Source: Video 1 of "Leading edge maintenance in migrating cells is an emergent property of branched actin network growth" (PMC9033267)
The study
The authors combine high-speed imaging of migrating human neutrophil-like HL-60 cells with a computer model of actin growth against a membrane, to study the shape of the lamellipodium's leading edge.

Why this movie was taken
It is part of the basic description, with no drug treatment mentioned. A differentiated HL-60 cell is confined between fibronectin-coated glass and a 1% agarose pad containing 1 nM fMLP, at 37 °C. It is filmed by phase contrast (100x, no fluorescent marker) and rotated so its direction of motion points up. Coloured lines are computer-segmented leading edge contours, blue (t=0 s) to red (t=30 s), every 2 s; they are present in both the first and last frames. Top inset: magnified contours of the boxed region, 0-2 s, every 50 ms. Bottom inset: whole cell at the last time point. Scale bars: 5 µm (main), 1 µm (top inset). Acquisition was at 20 Hz; the time between movie frames is not stated, and the printed times label contours, not a running clock.

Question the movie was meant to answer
How do the position and shape of the leading edge behave over time, at fine and larger scales?

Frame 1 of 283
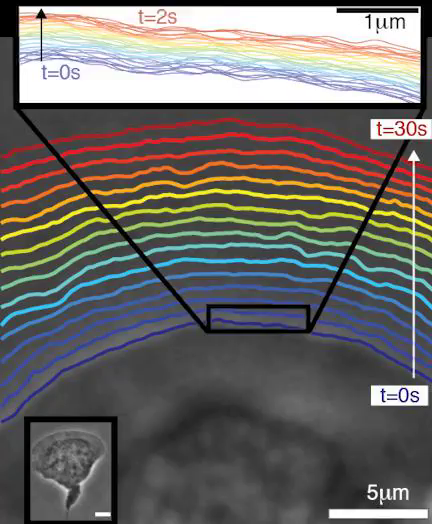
The system is a crawling neutrophil-like HL-60 cell, polarised into a broad front and a narrow rear. In the whole-cell inset, taken at the last time point, a fan-shaped lamellipodium leads a granular cell body that tapers into a thin uropod. From other work, the lamellipodium is a thin sheet of branched actin. Arp2/3 seeds new filaments near the membrane, growing barbed ends push it forward, and capping and disassembly recycle subunits. fMLP stimulates the receptor signalling that promotes this assembly, while actomyosin contraction typically retracts the rear. Because filaments grow and branch stochastically, the edge should roughen unless something evens it out; the experiment asks how its shape behaves while it advances.

At this first moment the cell already has an established front: its convex edge lies along the earliest contour, ahead of a smooth, organelle-poor band about 4 µm deep, with the granular body behind. The contours drawn ahead are its later positions, so they preview the outcome: about 10 µm of advance at the centre in 30 s, roughly 0.35 µm/s, and about 13 µm on one flank. The edge stays a single convex arc but opens out, its radius of curvature roughly doubling from about 15 to 29 µm. Small bumps and dents come and go along it. Over 2 s, the finer contours undulate and cross as they advance, suggesting local fluctuations around steady protrusion, though segmentation noise may contribute to the smallest.

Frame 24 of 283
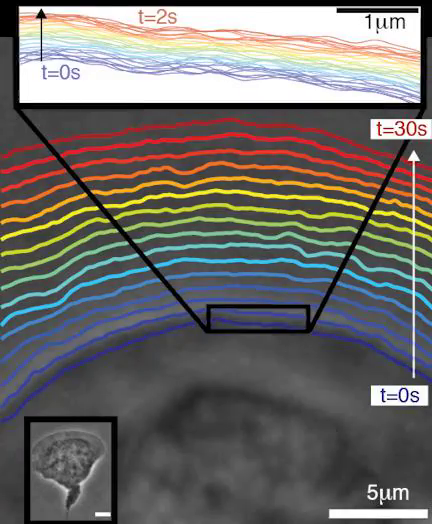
The front protrudes as one coherent sheet, but one flank outpaces the centre. The dark lamellipodial margin has crossed the earliest contour and lies at or just past the second, so about 2.4 s has passed if the frames span the 30 s evenly. Between those two contours the centre gains about 0.55 µm, one flank about 0.6 and the other about 0.9, so the steep arc is already beginning to open out. Part of this is geometry, because growth perpendicular to a sloping membrane sweeps it further forward. The faster flank also gains more along its own perpendicular, about 0.4 against 0.3 µm/s, so net assembly is probably locally higher there. At the central speed, net growth would be about 100 actin subunits per second at a barbed end facing straight forward, more if filaments also slip rearward. Shared membrane tension probably helps couple neighbouring filaments, but phase contrast shows neither.

The front of the body moves forward by about 0.9 to 1.3 µm, slightly more than the edge, so the organelle-poor band does not widen. Thus the whole cell is translocating, rather than just extending its front. Rear contraction and adhesion turnover probably carry the body forward. The body's dark rim deepens on one shoulder and pales on the far side, which suggests a local thickness change or a slight focus shift.

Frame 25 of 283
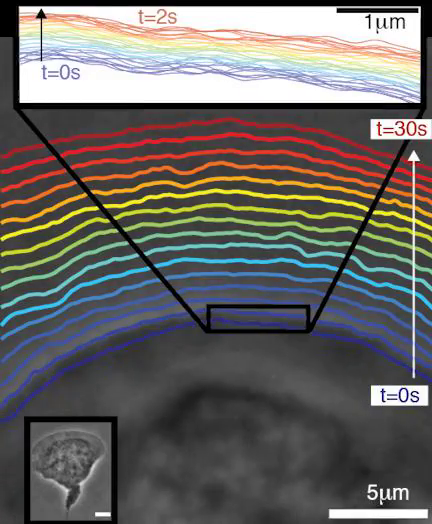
The cell shows no resolvable change between these two neighbouring frames: the lamellipodial margin stays at or just past the second contour, and the body keeps its distance behind, with its dark front boundary unchanged.

This stillness does not mean protrusion has paused. If the 283 frames span the 30 s evenly, about 0.1 s separates them, and at 0.3 µm/s the edge would gain only about 30 nm, roughly ten subunits at a forward-facing barbed end and below what this view resolves. The finely sampled contours show why the step is hard to read: over 50 ms, local excursions rival the net advance, so successive outlines cross. Individual filaments probably stall and grow unevenly on this timescale, and steady motion emerges only as many are averaged over seconds.

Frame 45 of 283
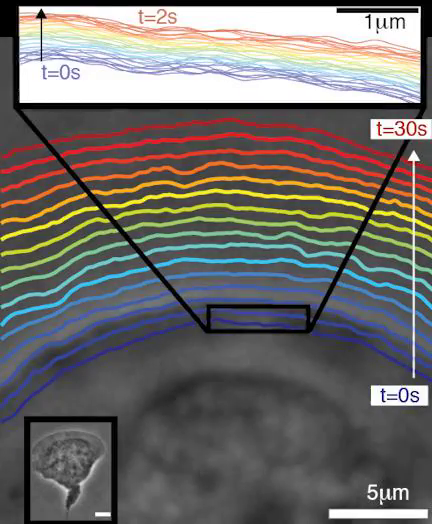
The lamellipodium keeps protruding while the cell body behind it changes shape. The dark margin has moved from about the second contour to about the third in roughly 2 s, gaining about 0.65 µm at the centre, 0.75 on one flank and nearly 1 µm on the other. Sustained actin assembly at this pace supports reading the earlier stillness as too short a step to resolve, not a pause, and the arc goes on opening out.

The body follows less uniformly. Its front was lopsided, with a dark shoulder on one side; the lagging side gains about 1.1 µm against 0.8 µm at the centre, leaving a rounder arc with a paler rim there. The smooth dark outline around mottled contents, about 10 µm wide, could be the front of a forward-lying nucleus rather than simply organelle-packed cytoplasm. Leukocytes often carry the nucleus forward (PMC12307229), and a vehicle-treated HL-60 cell in this study has a similar rimmed, rounded compartment behind its lamellipodium, but no marker identifies it here. Probably rear contraction pushes these contents forward and reshapes them under the agarose.

The leading edge does not visibly copy this asymmetry, so its arc is probably set mainly within the lamellipodium, by its actin network and membrane, rather than shaped directly by the body.

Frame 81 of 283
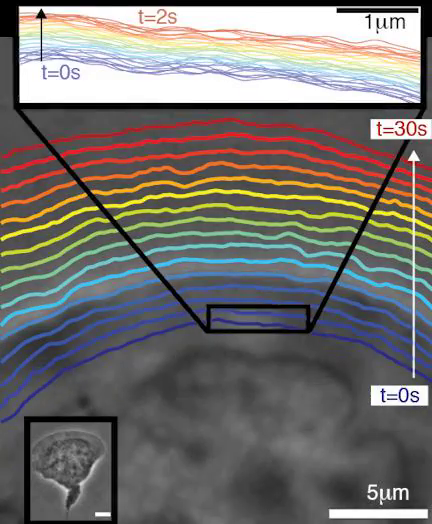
The lamellipodium keeps its pace, moving from about the third contour to about the fifth in roughly 4 s. It gains about 1.3 µm at the centre and 1.5 to 1.6 µm on the flanks, so the arc continues to flatten while staying smooth. Actin assembly therefore continues to outpace retrograde flow across the visible front, and no local fluctuation has grown into a lasting bulge or collapse.

The body advances almost as far as the edge, leaving the organelle-poor band near 4 µm deep. Front assembly and body transport remain matched over several seconds, probably through traction, membrane tension and rear contraction, although none of these is visible here.

The body's front does not stay rounded: one shoulder leads again and its rim thickens, then the lagging side catches up, leaving a flatter front with a shallow central dip. A second, smaller dark-rimmed bulge lies beside it across a cleft. Such an outline would fit a lobed nucleus being reshaped as it is pushed forward, although shifting contractile forces or crowded organelles could also produce it. Behind it, two dark masses a few micrometres across come into view and travel forward with the cell; they too could be nuclear lobes or dense organelle clusters. The leading edge again does not mirror these changes, strengthening the case that edge shape is controlled locally.

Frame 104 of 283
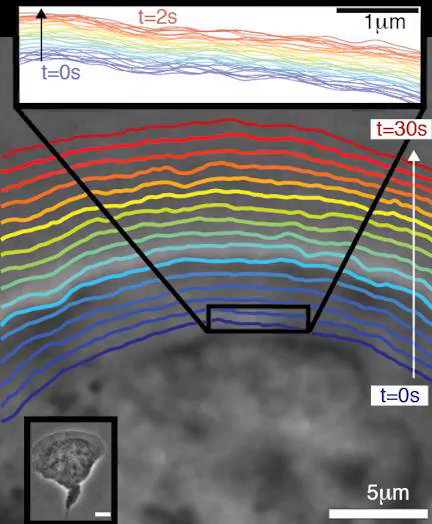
The lamellipodium keeps protruding, and a local lag opens on one flank. Its margin moves from about the fifth contour to slightly beyond the sixth, roughly 0.9 µm in an estimated 2.4 s, so actin assembly drives about 0.36 µm/s on average. On the flank nearest a dark granule, however, a stretch about 3 µm wide falls behind and leaves an indentation roughly 0.25 µm deep on the sixth contour. Net assembly is probably locally weaker there, or adhesion briefly holds that part of the edge.

The granule offers a separate check on the body: it travels forward about 0.75 µm, a little less than the edge beside it, and drifts a similar distance toward the cell's midline. Cytoplasmic contents are therefore being carried along, probably by contraction and flow as the cell translocates.

The dip in the body's front fills progressively, first shallowing between the two shoulders and then leaving a continuous dome with a paler, thinner rim. Most of the dome gains 1.1 µm or more, slightly ahead of the edge, so the organelle-poor band narrows a little toward 3.5 to 4 µm over parts of the front. The rim could be a nuclear outline rounding up, or cytoplasm moving into the indentation; a change in thickness or focus could alter its contrast.

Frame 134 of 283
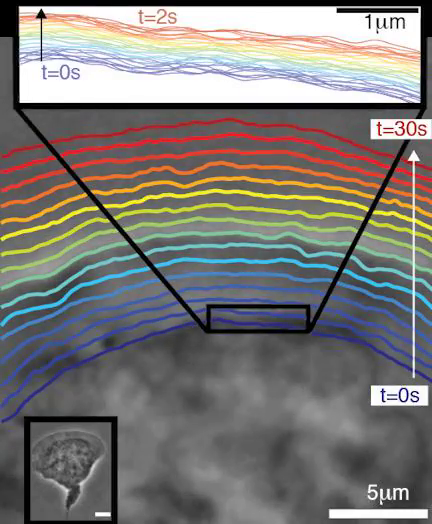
The front keeps protruding at about 0.36 µm/s while its outline roughens, and cytoplasm inside the cell moves faster in places. The lamellipodial margin reaches about the eighth contour, roughly 1.2 µm further on in an estimated 3.2 s. On the flank away from the granule, steps 0.3 to 0.4 µm deep appear on the seventh contour and have largely softened by the eighth, about 2 s later. The indentation on the granule's flank, about 3 µm wide, instead stays near 0.3 µm deep. Fluctuations therefore arise on the moving edge and remain bounded, but this wide one relaxes more slowly than the narrow ones, as expected if neighbouring filaments or membrane tension have to smooth it over a longer stretch.

The flank granule advances a little over 2 µm, nearly twice as far as the edge beside it, with its quickest stretch midway, and ends at the body's front boundary. The earlier reading of simple carriage with the cell was therefore incomplete: forward flow, perhaps driven by contraction, or motor transport must add to it. The surrounding flank also fills forward, broadening the granular front. The organelle-poor band still persists, probably because dense lamellipodial actin and the sheet's thinness exclude most organelles.

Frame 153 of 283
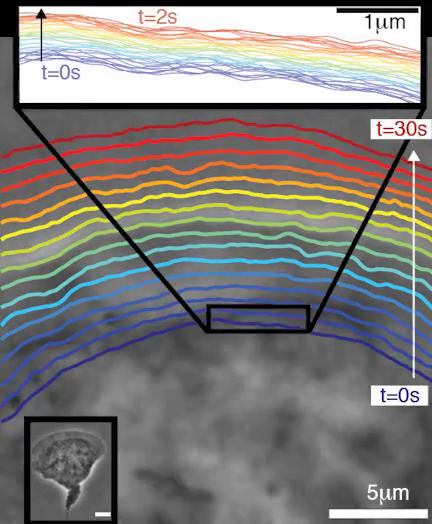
The leading edge keeps advancing while a small local bulge subsides. The lamellipodial margin moves from about the eighth contour to the ninth, roughly 0.7 µm in an estimated 2 s. Off-centre, between the midline and the flank away from the granule, the eighth contour carries a bump about 0.25 µm high and 1 µm wide with a notch beside it; on the ninth the notch has mostly filled and the bump is lower and broader. Its neighbours have therefore caught up as the whole edge moved forward. Filaments growing obliquely to the membrane probably spread the excess sideways, while membrane tension may slow the part that leads; the contours alone cannot separate these. The wider indentation on the granule's flank persists at about 0.3 µm, so not every deviation relaxes this quickly.

The flank granule advances about 1.2 µm, still faster than the edge, so its surge was not brief. It now lies about 4.5 µm behind the edge, at or slightly ahead of the granular body's boundary, suggesting that organelle exclusion there is gradual rather than a sharp barrier. Body texture shifts near its front, probably through continued cytoplasmic rearrangement.

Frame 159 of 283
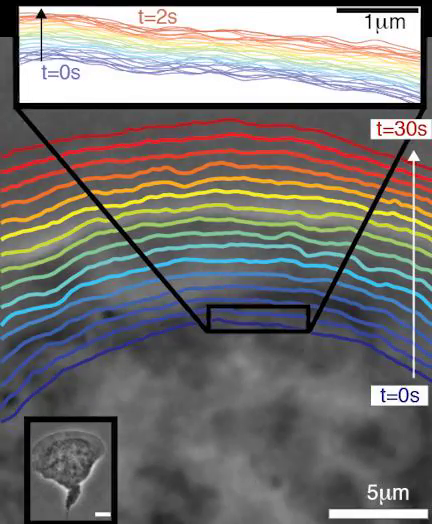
The front continues its steady protrusion, while cytoplasm behind it rearranges without a comparable change at the edge. Six frames represent only about 0.6 s, so actin assembly at 0.3 µm/s should add roughly 0.2 µm. The lamellipodial margin shifts about that little, staying near the ninth contour with its arc intact.

The flank granule also moves forward only about 0.1 to 0.2 µm, close to the edge's pace and slower than its recent average. Its surge may be ending, as expected if bursts of cytoplasmic flow or motor transport alternate with simple carriage, but the step is too short to be sure.

Deeper in the body, a diffuse dark patch becomes progressively darker and longer, and a rounder one beside it becomes more distinct. Dense organelles or part of the nucleus probably shift into the focal plane or gather there; phase contrast cannot identify them. One shoulder of the body's front also darkens slightly, without a matching bend in the lamellipodium.

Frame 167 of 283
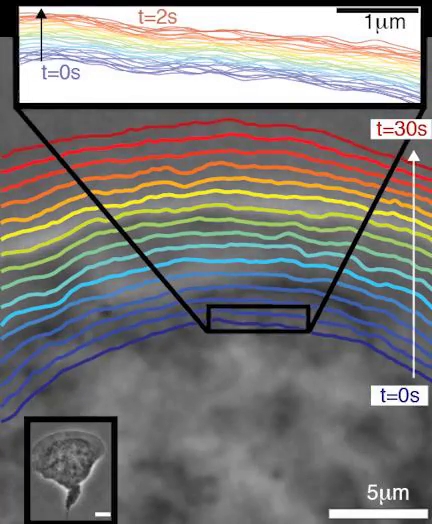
The cell continues as a moving whole, but its flank granule stops keeping up. Eight frames correspond to about 0.8 s, and the dark lamellipodial margin moves a further 0.3 µm, now lying between the ninth and tenth contours. Net actin growth therefore continues near 0.35 µm/s, with the broad arc intact.

The flank granule advances less than 0.1 µm over the same time, so it nearly stalls relative to the substrate while the edge draws away. Simple carriage with the cell would have moved it as far as the front. Its travel is therefore intermittent, a surge followed by a pause, as when motor transport or local cytoplasmic flow starts and stops, although phase contrast cannot tell which had driven it.

Deeper in the body, the elongated dark patch keeps gaining contrast against its surroundings as it moves forward. Denser material may be gathering there or entering the focal plane; the visible edge again forms no matching bend.

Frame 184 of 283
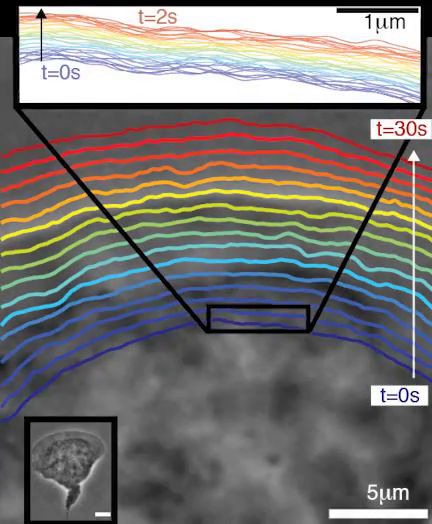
The cell keeps translocating as one unit, with the deeper cytoplasm following the front at nearly its speed. Seventeen frames correspond to about 1.8 s, during which the lamellipodial margin passes the tenth contour to lie between it and the eleventh, some 0.65 µm. Net actin growth thus stays near 0.36 µm/s. The flank indentation still present on the tenth contour is much shallower on the eleventh, so even this wide deviation relaxes, after roughly 8 s.

A small dark granule and the elongated dark patch deep in the body both travel forward by roughly 0.7 to 0.8 µm. Material several micrometres behind the front therefore keeps pace, as expected if rear contraction carries the cytoplasm along. The flank granule resumes forward movement after its pause and averages close to the edge's pace while losing contrast.

The deep patch continues to darken against its surroundings; brief palings affect the whole image and are not changes in the patch. A gradual change in thickness, focus or packing of dense material could explain the trend.

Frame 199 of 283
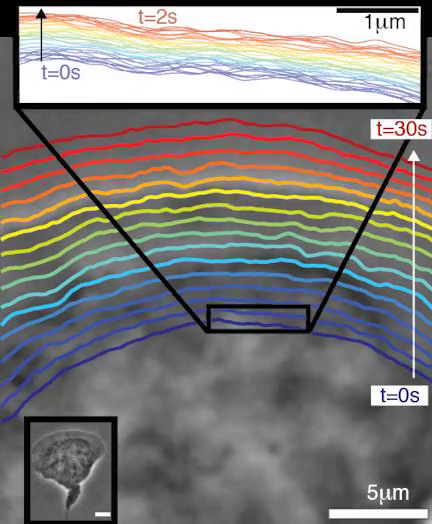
The cell continues to translocate as a unit, with cytoplasm several micrometres behind the front nearly keeping pace. Fifteen frames represent about 1.6 s, and the lamellipodial margin passes from just behind the eleventh contour to between the eleventh and twelfth, roughly 0.55 µm. Net actin growth remains near 0.35 µm/s. The eleventh contour is the smoothest for some time: the flank indentation and the steps of the previous seconds have largely evened out, so the edge has returned close to its earlier roughness while moving on at the same rate.

The small deep granule moves forward steadily by about 0.55 µm, matching the edge. The elongated dark patch gains slightly less, nearly 0.5 µm, while spreading into a larger dark area. That fits bulk transport, probably driven by rear contraction, with some reshaping of what is carried. The patch keeps its contrast against its surroundings through the image's overall brightness fluctuations, so it is probably a lasting dense structure, such as a nuclear lobe or an organelle cluster.

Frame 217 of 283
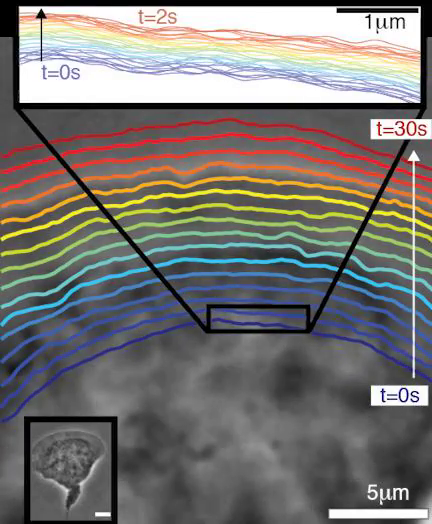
The front continues protruding steadily while a local lag opens in it, and the deeper cytoplasm no longer moves as one mass behind. Eighteen frames represent about 1.9 s, and the lamellipodial margin advances roughly 0.65 µm, from between the eleventh and twelfth contours to between the twelfth and thirteenth. On the twelfth contour, a dent about 0.3 µm deep and 3 µm wide has formed slightly off the midline, where the preceding contour was almost smooth. That stretch gained about 0.5 µm since the eleventh contour against 0.7 µm for the front as a whole. Net protrusion has therefore slowed locally, through weaker assembly or a brief hold by adhesion, without slowing the rest of the front.

The elongated dark patch follows at about two thirds of the edge's speed and grows slightly larger and darker. The small deep granule moves only about 0.25 µm, mostly at the start, then nearly stops, so its earlier steady carriage was only one phase. Beside it, a thin hook-shaped dark structure shifts sideways and bends into a tighter curve. Organelles are probably sliding past one another as cytoplasm flows and shears, although movement through focus could also change these outlines.

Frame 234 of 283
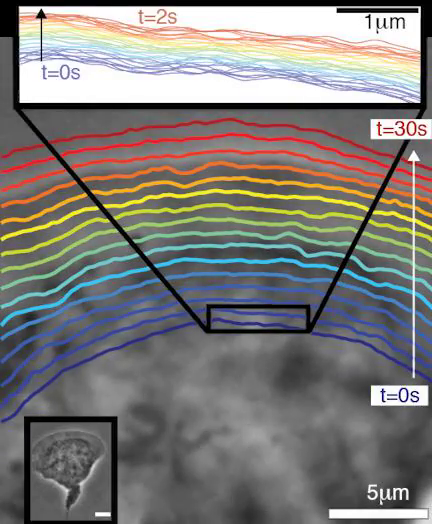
The front keeps protruding at its usual rate while its off-centre dent reaches its greatest depth. Seventeen frames represent about 1.8 s, during which the lamellipodial margin moves roughly 0.65 µm, from between the twelfth and thirteenth contours to between the thirteenth and fourteenth. On the thirteenth contour the dent is about 0.35 µm deep, slightly more than on the twelfth. The dented stretch has by now nearly regained the front's speed, so the lag has neither stalled the front nor spread. Fluctuations here can grow for a couple of seconds and still remain bounded.

Deeper in the body, a dark band that already curved around a paler centre becomes sharper. It is only about half a micrometre thick and resembles the thread-like structures beside it, so a bent, elongated organelle such as a mitochondrion is more likely than a nuclear lobe, though no marker identifies it. The smaller hook-shaped structure stretches out into a thin, wavy thread as it moves forward. This fits continued internal shear, with no matching deformation at the edge. A bright halo at the back of the view marks the rear flank of the cell, on the side away from the flank granule, moving forward as the cell advances.

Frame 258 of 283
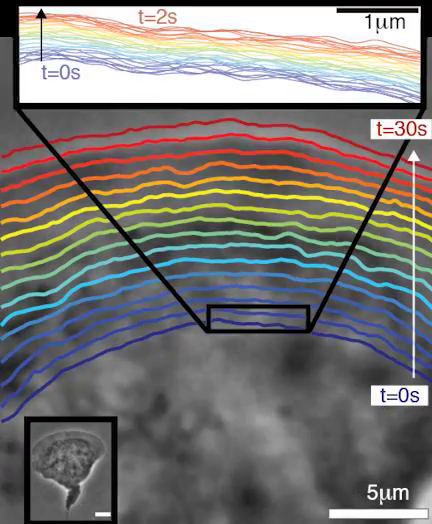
The front keeps protruding, and the stretch that had lagged rejoins the smooth arc. Twenty-four frames represent about 2.5 s, during which the lamellipodial margin moves roughly 0.95 µm, from between the thirteenth and fourteenth contours to just short of the fifteenth. On the fourteenth contour the dent has shrunk from about 0.35 to 0.1 µm, because the lagging stretch gained about 0.9 µm since the thirteenth against about 0.73 µm for the front as a whole. Faster net growth there closed the deficit, probably as filaments spread in from the flanks, with membrane tension possibly helping.

Deeper in the body, the small dark granule that had stopped appears to move again, after fading briefly, and gains about 1.5 µm, more than the edge. Stopping and then outrunning the cell argues against simple carriage and suggests intermittent transport by motors or local flow. The curved band around a paler centre persists, then fades along one arm and shrinks to a compact dark spot. An elongated organelle straightening, breaking up or tilting out of the focal plane could produce this. The leading edge shows no matching deformation.

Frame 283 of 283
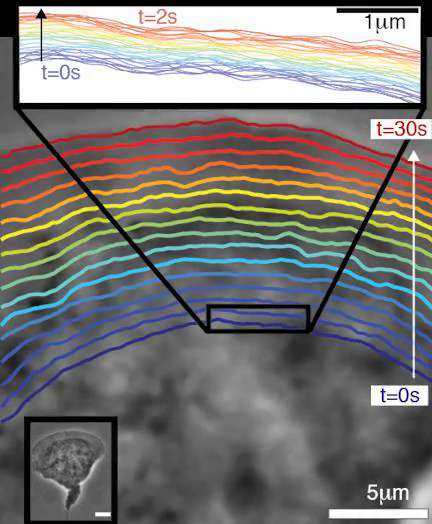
The front completes its advance, with the lamellipodial margin moving about 0.95 µm in roughly 2.6 s, from just short of the fifteenth contour to the sixteenth and last. Its arrival there on the final frame supports the even frame timing assumed earlier. The organelle-poor band, still about 4 to 5 µm deep, persists.

Deeper in the body, the small dark granule makes a rapid oblique run. It covers well over 1 µm in about 1 s, roughly three times the edge's speed and partly sideways, then almost stops. A straight burst between pauses fits motor transport better than carriage with the cell, although a local jet of cytoplasm could also do this. The compact dark spot moves forward at close to the edge's speed while paling into a diffuse cluster, and the thread beside it stretches, then fades. A rounded dark mass a few micrometres wide is now prominent near the rear of the view; it could be another dense organelle cluster or a nuclear lobe.

Over 30 s the edge gained about 10 µm at its centre without accumulating lasting bumps, while the arc opened out. Its final outline is still slightly irregular, so fluctuations are continually made and erased. From other work, Arp2/3 branches grow at about 70° to their parent filaments (PMC7755917), which would let growth spread sideways; membrane tension could also contribute. This movie shows that the fluctuations stay bounded but cannot separate the causes.

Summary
A neutrophil-like cell crawls by extending a thin lamellipodium while its body follows. From other work, branched actin assembly pushes the membrane forward and actomyosin contraction retracts the rear; neither is labelled here. The edge meets its contours evenly through the movie, reaching about the fifth by 8.5 s, the ninth by 16 s and the last at 30 s. Its centre gained about 10 µm, at roughly 0.3 µm/s in the first 4 s and about 0.36 µm/s afterwards. The arc stayed convex but flattened, mostly in the first 14 s, its radius of curvature rising from about 15 to 29 µm. Bumps and dents of 0.2 to 0.4 µm formed and relaxed: most within 2 to 4 s, one wide flank indentation over about 8 s. The organelle-poor band stayed near 4 to 5 µm deep, so body and front moved at matched average speeds. The body's front, possibly the outline of a lobed nucleus, changed shape repeatedly. Individual granules surged and paused, and thread-like organelles bent and stretched, without visible matching changes at the edge.

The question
The movie answers partly. It shows clearly that the edge's position advances steadily (frames 1, 81, 159, 199 and 283), while its shape fluctuates around a smooth convex arc. Over 50 ms, fine contours undulate and cross; over 2 s, net advance dominates. Larger deviations come and go. Steps on one flank at 12 s largely soften by 14 s, a flank indentation lasts from 10 to about 18 s, and an off-centre dent at 22 s deepens by 24 s and nearly disappears by 26 s. Roughness rises at about 10 to 18 s and then falls back. At the largest scale, the arc flattens. This shows bounded roughness in one cell. It does not give fluctuation spectra, separate the finest undulations from segmentation noise, or identify the stabilising mechanism.

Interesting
1. One flank advanced about 13 µm against 10 µm at the centre. Equal growth perpendicular to a sloping edge explains much of the flattening on the other flank. The faster flank also grew 10 to 20% faster along its own perpendicular, and the front's tilt turned by about 6°, so the cell was probably also turning slightly. I am confident of the flattening, moderately so of the turn. Measuring local normal speed around the whole edge in many cells would test it.

2. The dent deepened before it recovered, and its stretch then outgrew the rest of the front to catch up. Local assembly may lag until obliquely growing neighbours fill in, or adhesion may briefly hold the edge. Confidence is good for the event, low for the cause. Imaging labelled actin and adhesions, with partial Arp2/3 inhibition, could show whether recovery slows.

3. Granules did not simply ride with the cell. The flank granule moved at up to twice the edge's speed at about 11-16 s, nearly stalled, then resumed. A deep granule paused, then ran obliquely at about three times the edge's speed near 27-28 s. Contraction-driven flow or motor transport could explain this. I am fairly sure of the bursts, not the driver. Tracking many granules alongside inert particles, with myosin II inhibition or microtubule depolymerisation, could separate these.

